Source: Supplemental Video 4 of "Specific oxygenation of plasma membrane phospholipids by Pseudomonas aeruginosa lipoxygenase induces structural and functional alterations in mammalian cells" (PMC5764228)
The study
The authors add purified recombinant PA-LOX, a lipoxygenase secreted by the bacterium Pseudomonas aeruginosa, to human red blood cells and to cultured human lung epithelial cells (A549), and examine membrane lipids and cell condition.

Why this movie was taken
It belongs to a set of eight live recordings of pre-confluent A549 cells in a glass-bottom 8-well slide, four wells with PBS only (controls) and four with 250 µg/ml PA-LOX. One randomly chosen spot per well was filmed by transmitted light (20x DIC objective, 488 nm laser); no fluorescent marker is described. Single grey panel. One image before the addition, then every 5 min for the first hour, then every 15 min for about 15 h (about 16 h in all), so frame spacing is not uniform. No printed clock or scale bar.

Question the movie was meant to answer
How do A549 cells look and behave over about 16 h in this condition, for comparison between wells with and without the enzyme?

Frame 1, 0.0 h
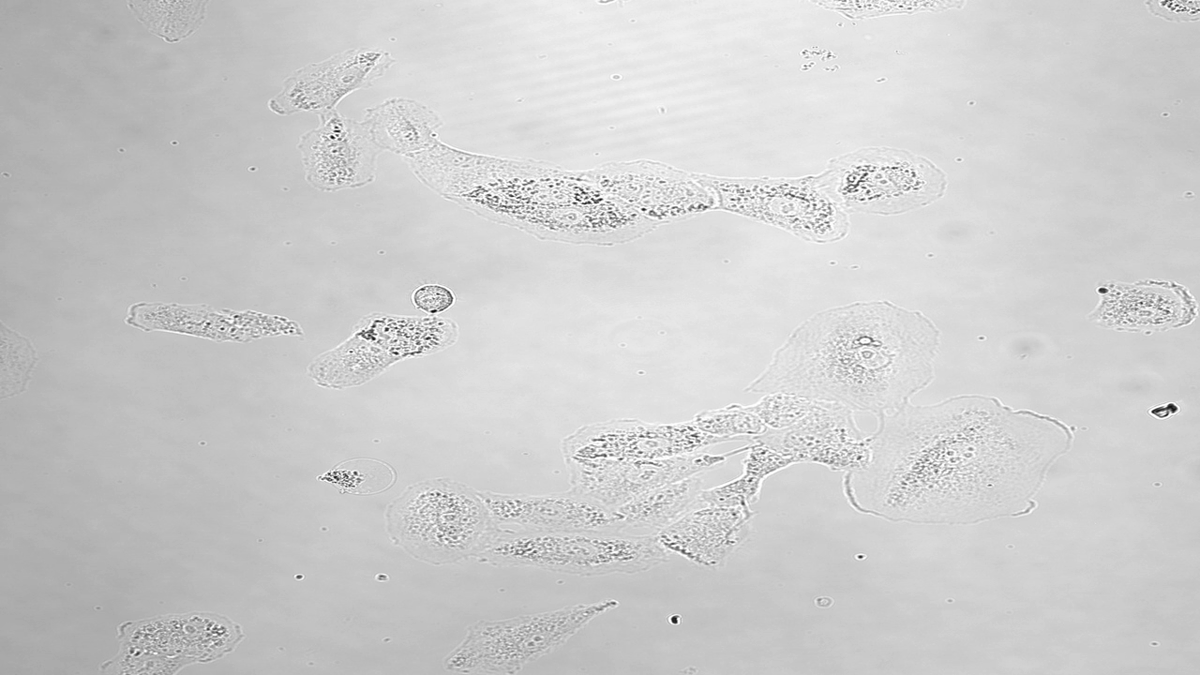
A549 cells, a human lung adenocarcinoma line with features of alveolar type II cells, are crawling on glass at a density that leaves them room to migrate and divide. Actin polymerization normally pushes out thin lamellae, adhesions to the substrate give traction, and junctions hold neighbours in loose islands. PA-LOX oxygenates polyunsaturated fatty acids, including those within membrane phospholipids, so it could disturb the plasma membrane these activities depend on. This well probably received only PBS, in which case it shows how the cells fare without that attack.

In this image, presumably taken before the addition, most cells look intact and well attached. They are spread flat around visible nuclei and nucleoli, with granular cytoplasm at the centre and clear lamellae outside. The granules may be mitochondria, lipid droplets or lamellar bodies; without a label they cannot be told apart. Two very broad cells beside the lower island have wide lamellae, one with a thickened, probably ruffling edge, while elongated cells suggest polarity for migration. A thin strand within that island may be a tether left as cells pulled apart.

Not every cell is healthy: a small, condensed cell carries a large clear bleb, probably from earlier damage. The round cell touching the granular cell of the middle island could be mitotic, poorly attached or dying; later frames may tell.

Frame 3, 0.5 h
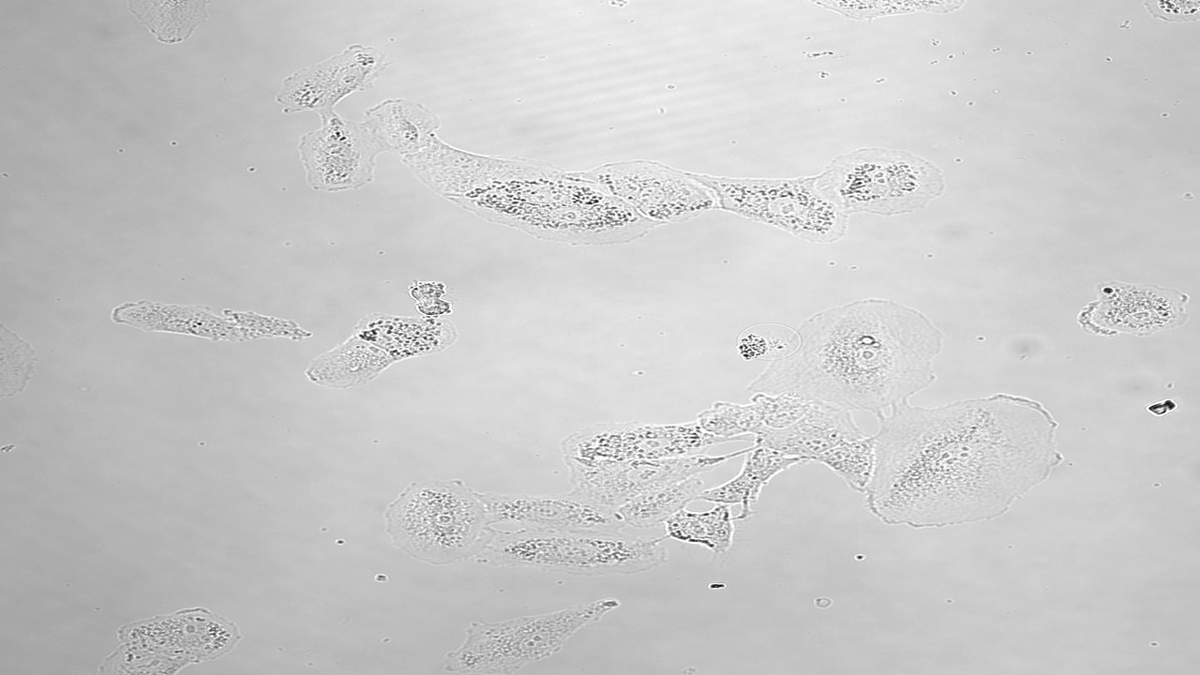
The cells remain attached and keep remodelling their edges, as expected of migrating epithelial cells, with no general rounding or lysis in at most half an hour. The isolated cell carrying a ruffle now shows it on the opposite side, where a lamella has advanced although the nucleus has not moved, so its protrusive actin has reorganised without net migration yet. The broadest cell has drawn in the margin that faces the end of the lower island.

In the lower island, one cell contracts steadily and darkens, opening a gap and leaving thin strands to its neighbours. This could be rounding for mitosis, when cells normally shrink from their adhesions and stay tethered by retraction fibres; simple actomyosin tension on weak contacts or a local injury could look the same at this stage.

The round cell stayed spherical at first, then became two granular lobes. This fits cytokinesis in a mitotic cell, though apoptotic blebbing could look similar; respreading of two daughters would decide. The bleb-bearing cell has travelled across the field far faster than crawling allows, so it is detached, probably dead or dying, and carried by the medium.

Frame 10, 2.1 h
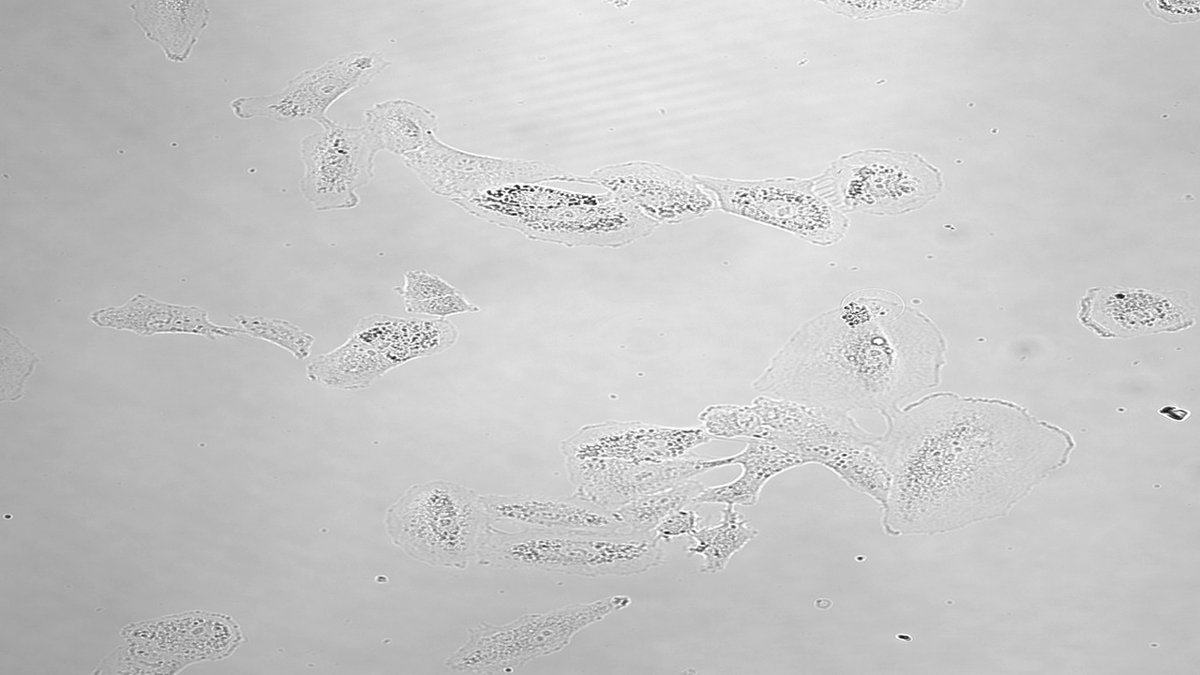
Two A549 cells have now completed division, so the cell cycle and the actin machinery are working within about two hours. The ambiguous pair of lobes flattened by about 0.9 h into two adjoining, attached cells, which favours cytokinesis over apoptotic blebbing. The contracting cell in the lower island proves to have been entering mitosis: it stayed compact, was elongated by 1.4 h, and had pinched into two by 1.6 h. Its strands were probably retraction fibres, which keep a rounding cell anchored. One daughter is already respreading with a spiky margin, probably rebuilding adhesions, while its sister remains compact.

Elsewhere, the uppermost cell on the left has sent out a long protrusion, and the elongated pair is pulling apart to a narrow contact, as migrating cells do. In the upper island a gap opens between the most granular cell and its neighbours, probably as tension across their contacts exceeds adhesion. The bleb-bearing cell has lodged at the edge of the broad cell, and its bleb persists; that neighbour stays well spread.

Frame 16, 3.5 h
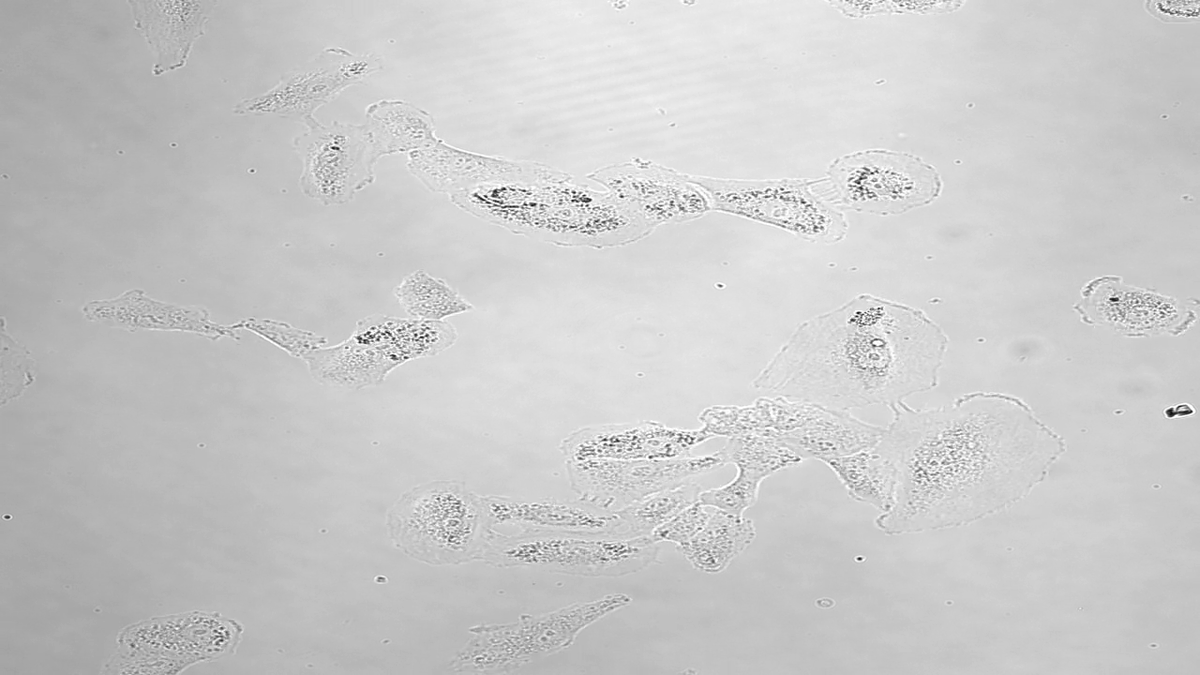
The newly divided A549 cells finish the return from mitosis to interphase shape. In the lower island the compact daughter flattens within about an hour, and by 3.0 h both sisters are spread side by side and touching neighbours, so adhesion to the glass and lamellar growth have recovered. The gap between cells of the upper island shrinks from an enclosed hole to an open notch, probably as lamellae advance from both sides.

Polarity and contacts remain changeable. The two broad cells now touch only through thin strands, while the lower one's ruffle is concentrated on its upper margin. The isolated cell beyond them now ruffles at opposite ends, suggesting competing fronts, and the uppermost left cell's protrusion has thinned as its other end ruffles.

The lodged dead cell now lies within the broad cell's outline: the broad cell's margin has moved past it, and the granular remnant flattens while the bleb's outline becomes faint without collapsing. The neighbour may be engulfing it, as lung epithelial cells can do with dying cells [PMC4896990], or it may simply be carrying the corpse on its surface; this view cannot tell. No wider death is apparent.

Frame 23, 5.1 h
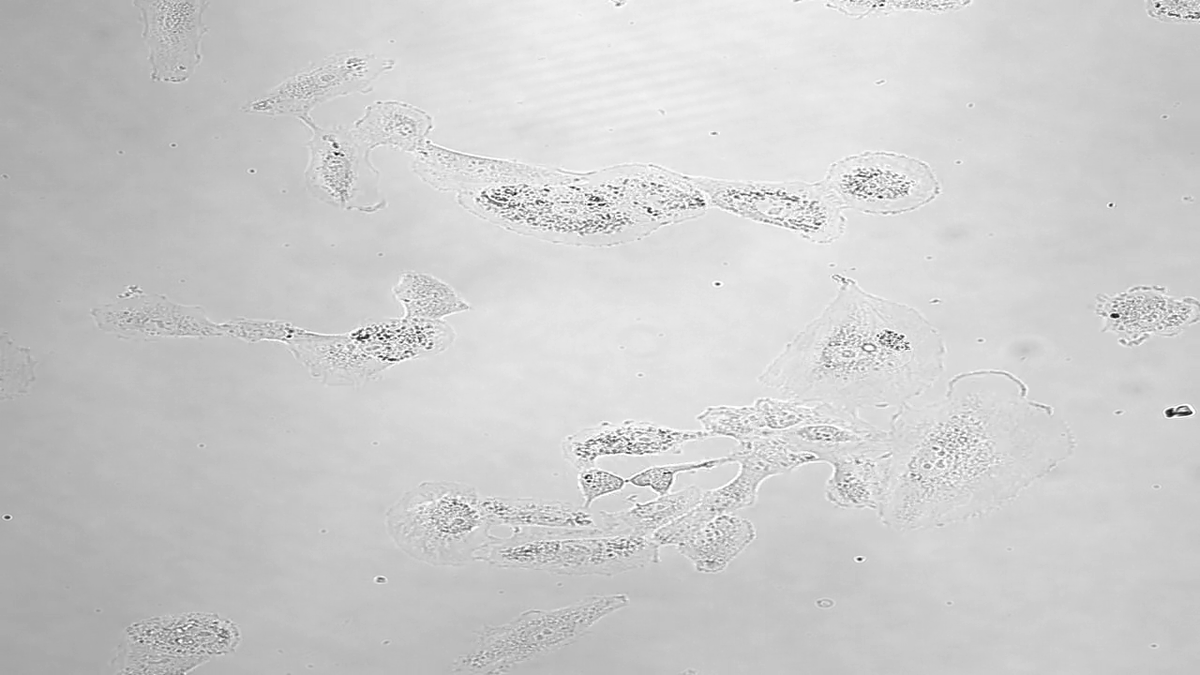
Another A549 cell divides in the lower island, the third seen here, so cells are still getting through mitosis five hours in. The pale cell beneath the heavily granular one is still broad at 4.4 h and compact by 4.6 h. By 5.1 h it has pinched into two angular lobes joined by a narrow bridge. Furrowing takes no longer than about 15 min, as expected of an actomyosin ring, and the bridge is probably the intercellular bridge before abscission. The cell is not seen to become a full sphere: its pulled-out corners and long strand to a neighbour show adhesions persisting through division.

The lower broad cell's ruffle shifts round its margin and ends as an arched front on the upper side, while the isolated cell exchanges its two ruffles for an irregular, lobed edge, so neither holds a stable polarity. In the upper island, lamellae close the last of the gap by about 4.4 h. In the upper broad cell, the granular cluster moves from above the nucleus to beside it, and a faint arc of its bleb travels with it at least until 4.9 h. The corpse is therefore moving as a unit and not visibly being broken down; whether it lies inside or on the surface is still open.

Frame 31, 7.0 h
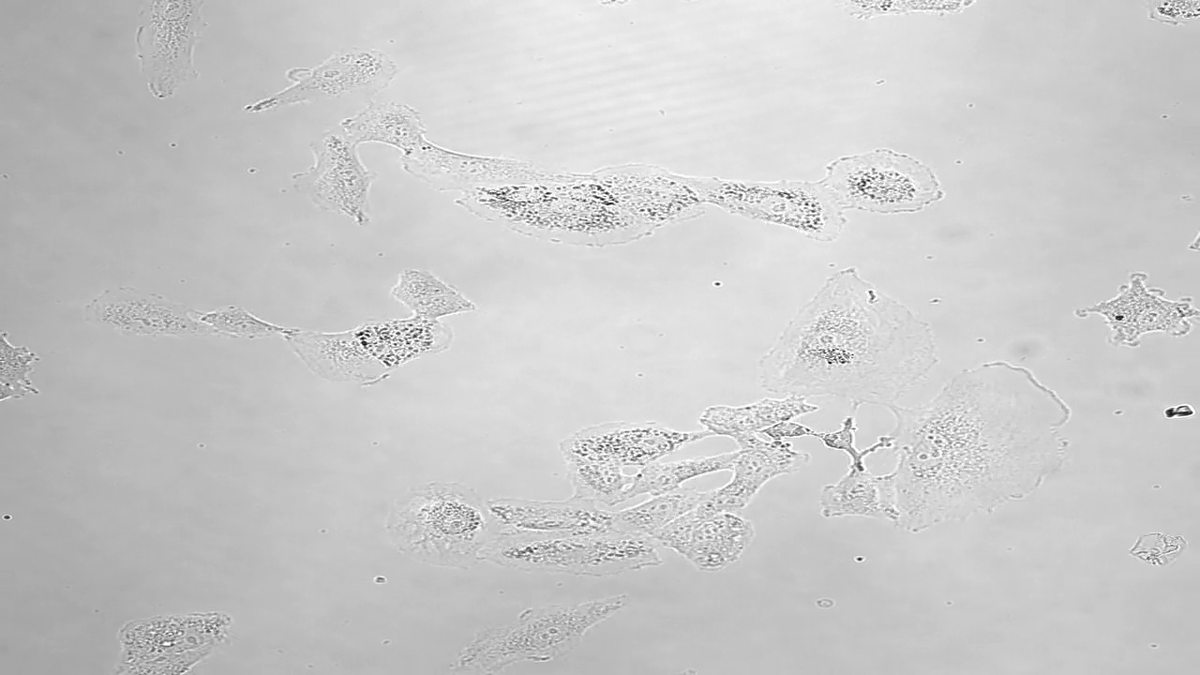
A fourth A549 cell divides in the lower island, while the daughters of the third rejoin their neighbours, so the cell cycle and re-adhesion still work at seven hours. The cell beside the upper broad cell is flat at 6.3 h, condensed and held by thin retraction fibres at 6.7 h, and two lobes joined by a narrow bridge at 7.0 h. One lobe already branches toward a neighbour. This resembles the previous division, though respreading must confirm it. The earlier sisters have regained flat shapes and broad contacts by about 6 h, probably as integrin adhesions and lamellae rebuild. A cell cut off by the edge of the field also condenses at 6.3 h and respreads with spiky margins by 6.7 to 7.0 h; this may be another division, but any furrow is out of view.

In the upper broad cell, the granular cluster swings on around the nucleus and lies below it. The bright vacuole-like ring beside the nucleus turns the same way, so the nuclear region and the cluster may be rotating together, perhaps driven by actin flow or microtubule motors. The isolated cell becomes star-shaped, probably through local retraction between persistent adhesions; stress is possible, but it stays attached. A crumpled, nearly transparent body drifts in by 6.5 h, probably a detached dead cell or fragment.

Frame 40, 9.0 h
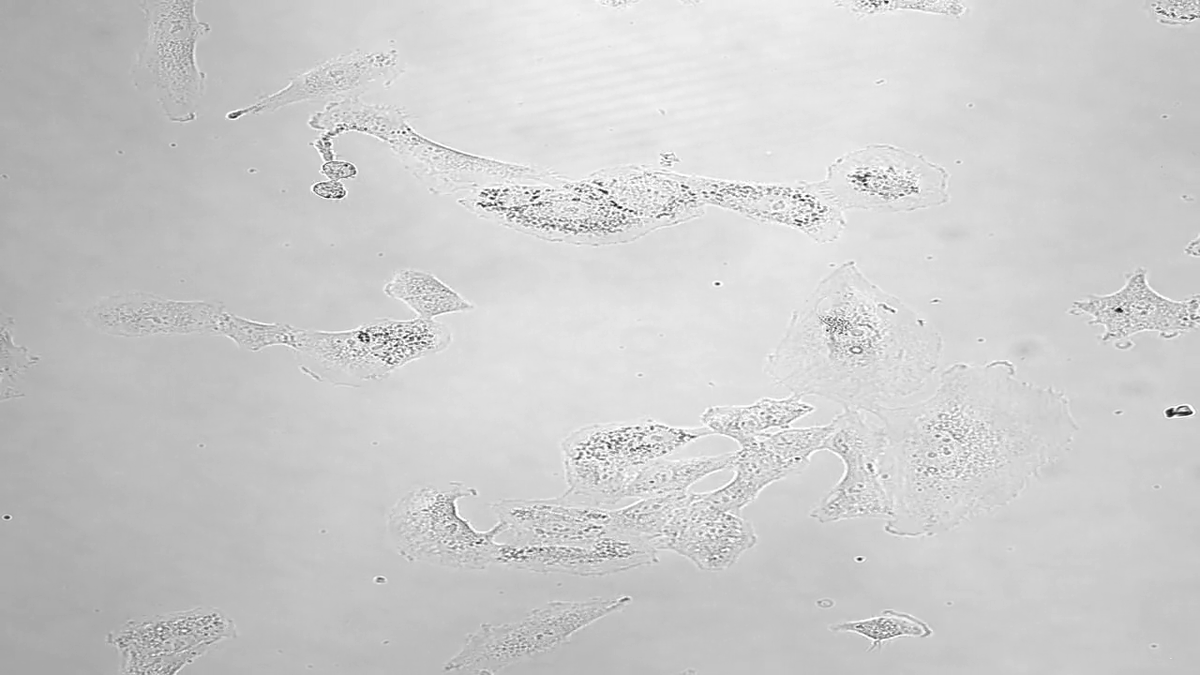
The fourth A549 division is now confirmed, and a fifth follows in the upper island, so cells still progress through mitosis at nine hours. The branched lobes begin flattening by 7.4 h and are spread among their neighbours by 7.7 h, as adhesions and lamellae rebuild. In the upper island, the spindle-shaped cell is flat at 8.3 h, compact at 8.6 h and pinched into two lobes by 9.0 h. Its beaded tether to a neighbour is probably a thick retraction fibre; respreading must still exclude apoptosis.

The round, flat cell at the end of the lower island draws in its inner side from about 7.9 h and becomes a crescent, either through local actomyosin contraction between remaining adhesions or as an early stage of rounding. The lower broad cell's long ruffle breaks into small ones, but it keeps a wide lamella. In its upper neighbour, the granular cluster continues in the same direction around the nucleus, and beside it the round outline of the bleb shows again at 8.6 to 9.0 h, at close to its original width. A corpse being digested would be expected to shrink, so it is either carried on the surface or held in a compartment that has not yet collapsed it.

The crumpled body drifts out of the field. A separate, motile cell crawls in behind a ruffled front.

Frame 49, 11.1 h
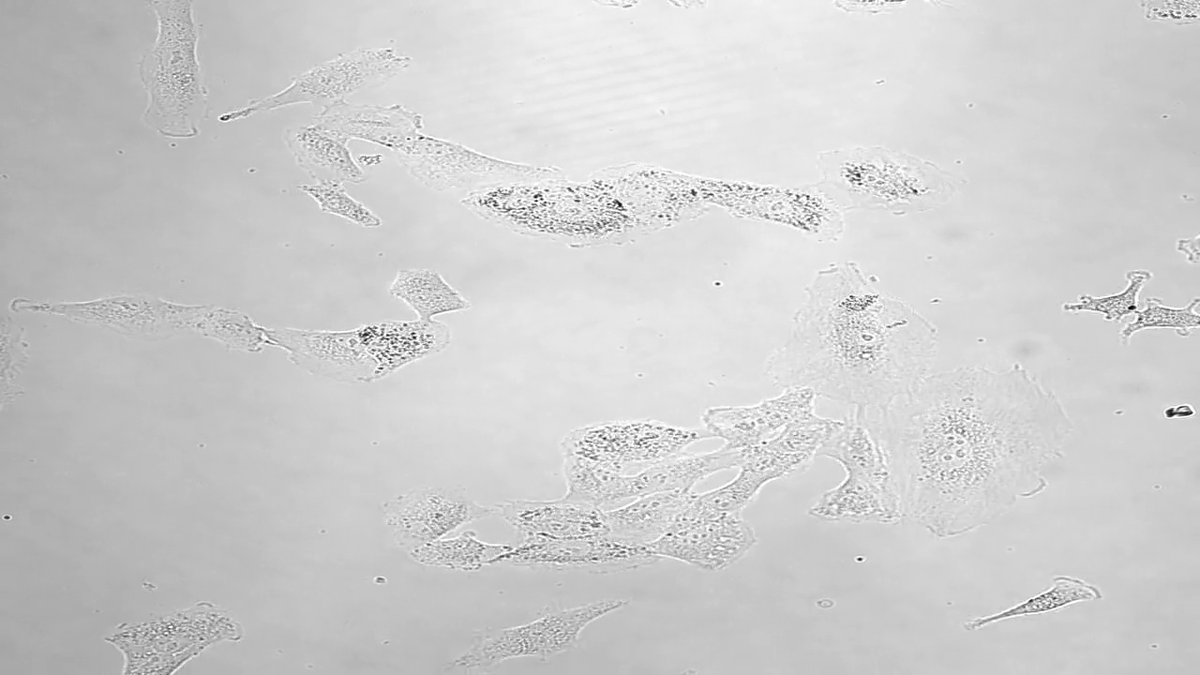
The A549 cells keep cycling, with two more divisions and the fifth now confirmed: its lobes are spreading by 9.3 h and lie as two attached cells by 11.1 h. The crescent cell of the lower island is dense at 9.5 h, angular and tethered by thin fibres at 9.7 h, and two lobes at 10.0 h; the sisters flatten side by side from about 10.4 h, so its inward retraction ended in mitosis. The star-shaped isolated cell draws in from 10.0 h, is oval with fine retraction fibres at 10.7 h, and has split into two spiky halves by 10.9 h. This strongly suggests cytokinesis and weakens the stress reading. The halves reach out again from the points where the mother's arms lay, in keeping with other cells, whose daughters respread along retraction fibres into the mother's footprint [PMC7614879].

Migration remains active. The small motile cell compacts, then re-elongates with a broad front and thin tail, probably a cycle of protrusion and rear contraction. The middle island's end cell extends a long process after 10.7 h. Ruffles return transiently around the lower broad cell. In its upper neighbour, the granular cluster completes a full circuit of the nucleus and lies above it again, which fits rotation of the whole nuclear region better than delivery of cargo to one place.

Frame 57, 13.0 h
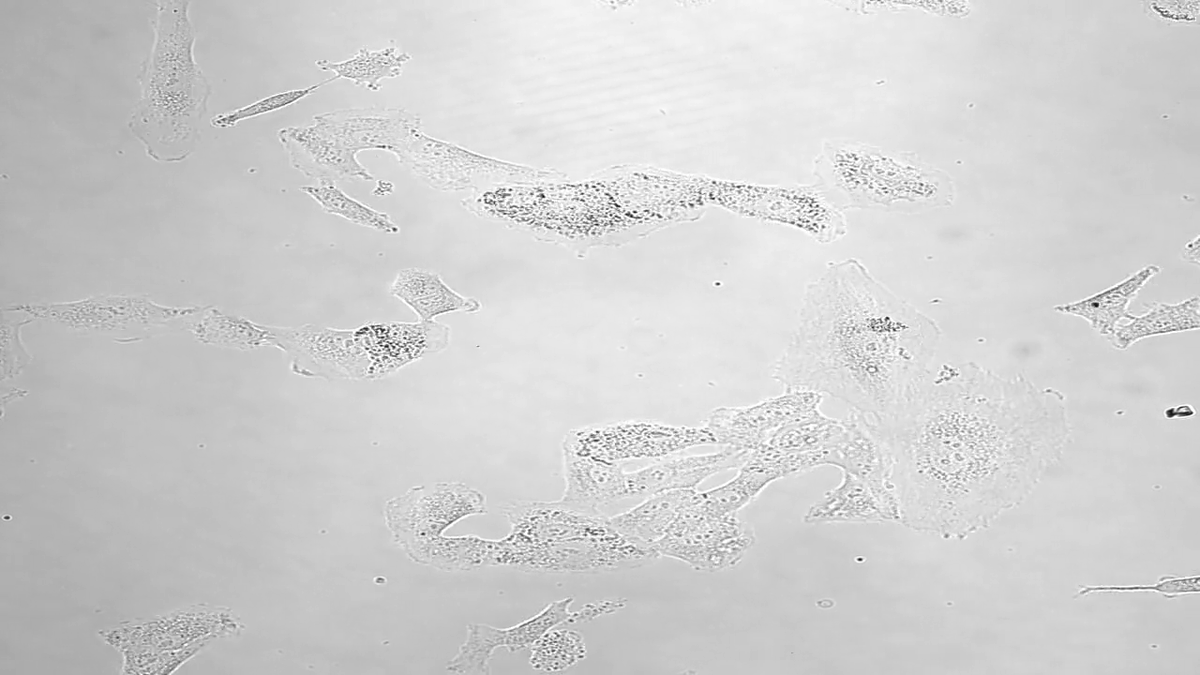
The A549 cells keep dividing at 13 h, with an eighth and ninth division in two elongated cells lying outside the main islands. The spindle cell below the lower island thickens at its middle by 11.4 h and is two lobes on long processes by 11.8 h. One daughter then branches and spreads, while the other is compact at first and from 12.5 h becomes a broader, rounded, coarsely granular body. That asymmetry may be slow re-adhesion, but blebbing from injury cannot yet be excluded. The upper left spindle cell condenses by 12.1 h and is pinched in two at 12.5 h; the halves then move apart on a thin strand by 13.0 h, probably the intercellular bridge.

The star-shaped cell's two halves broaden into smooth, attached triangles, confirming its division. A granular clump appears beside them by 11.6 h and reaches the margins of the broad cells by 13.0 h, probably drifting debris of unknown origin. On the upper broad cell, the corpse keeps both its granular cluster and a faint bleb outline as it starts a second turn around the nucleus. The small motile cell shortens, then advances outward with a lengthening tail, suggesting that its rear releases more slowly than its front advances.

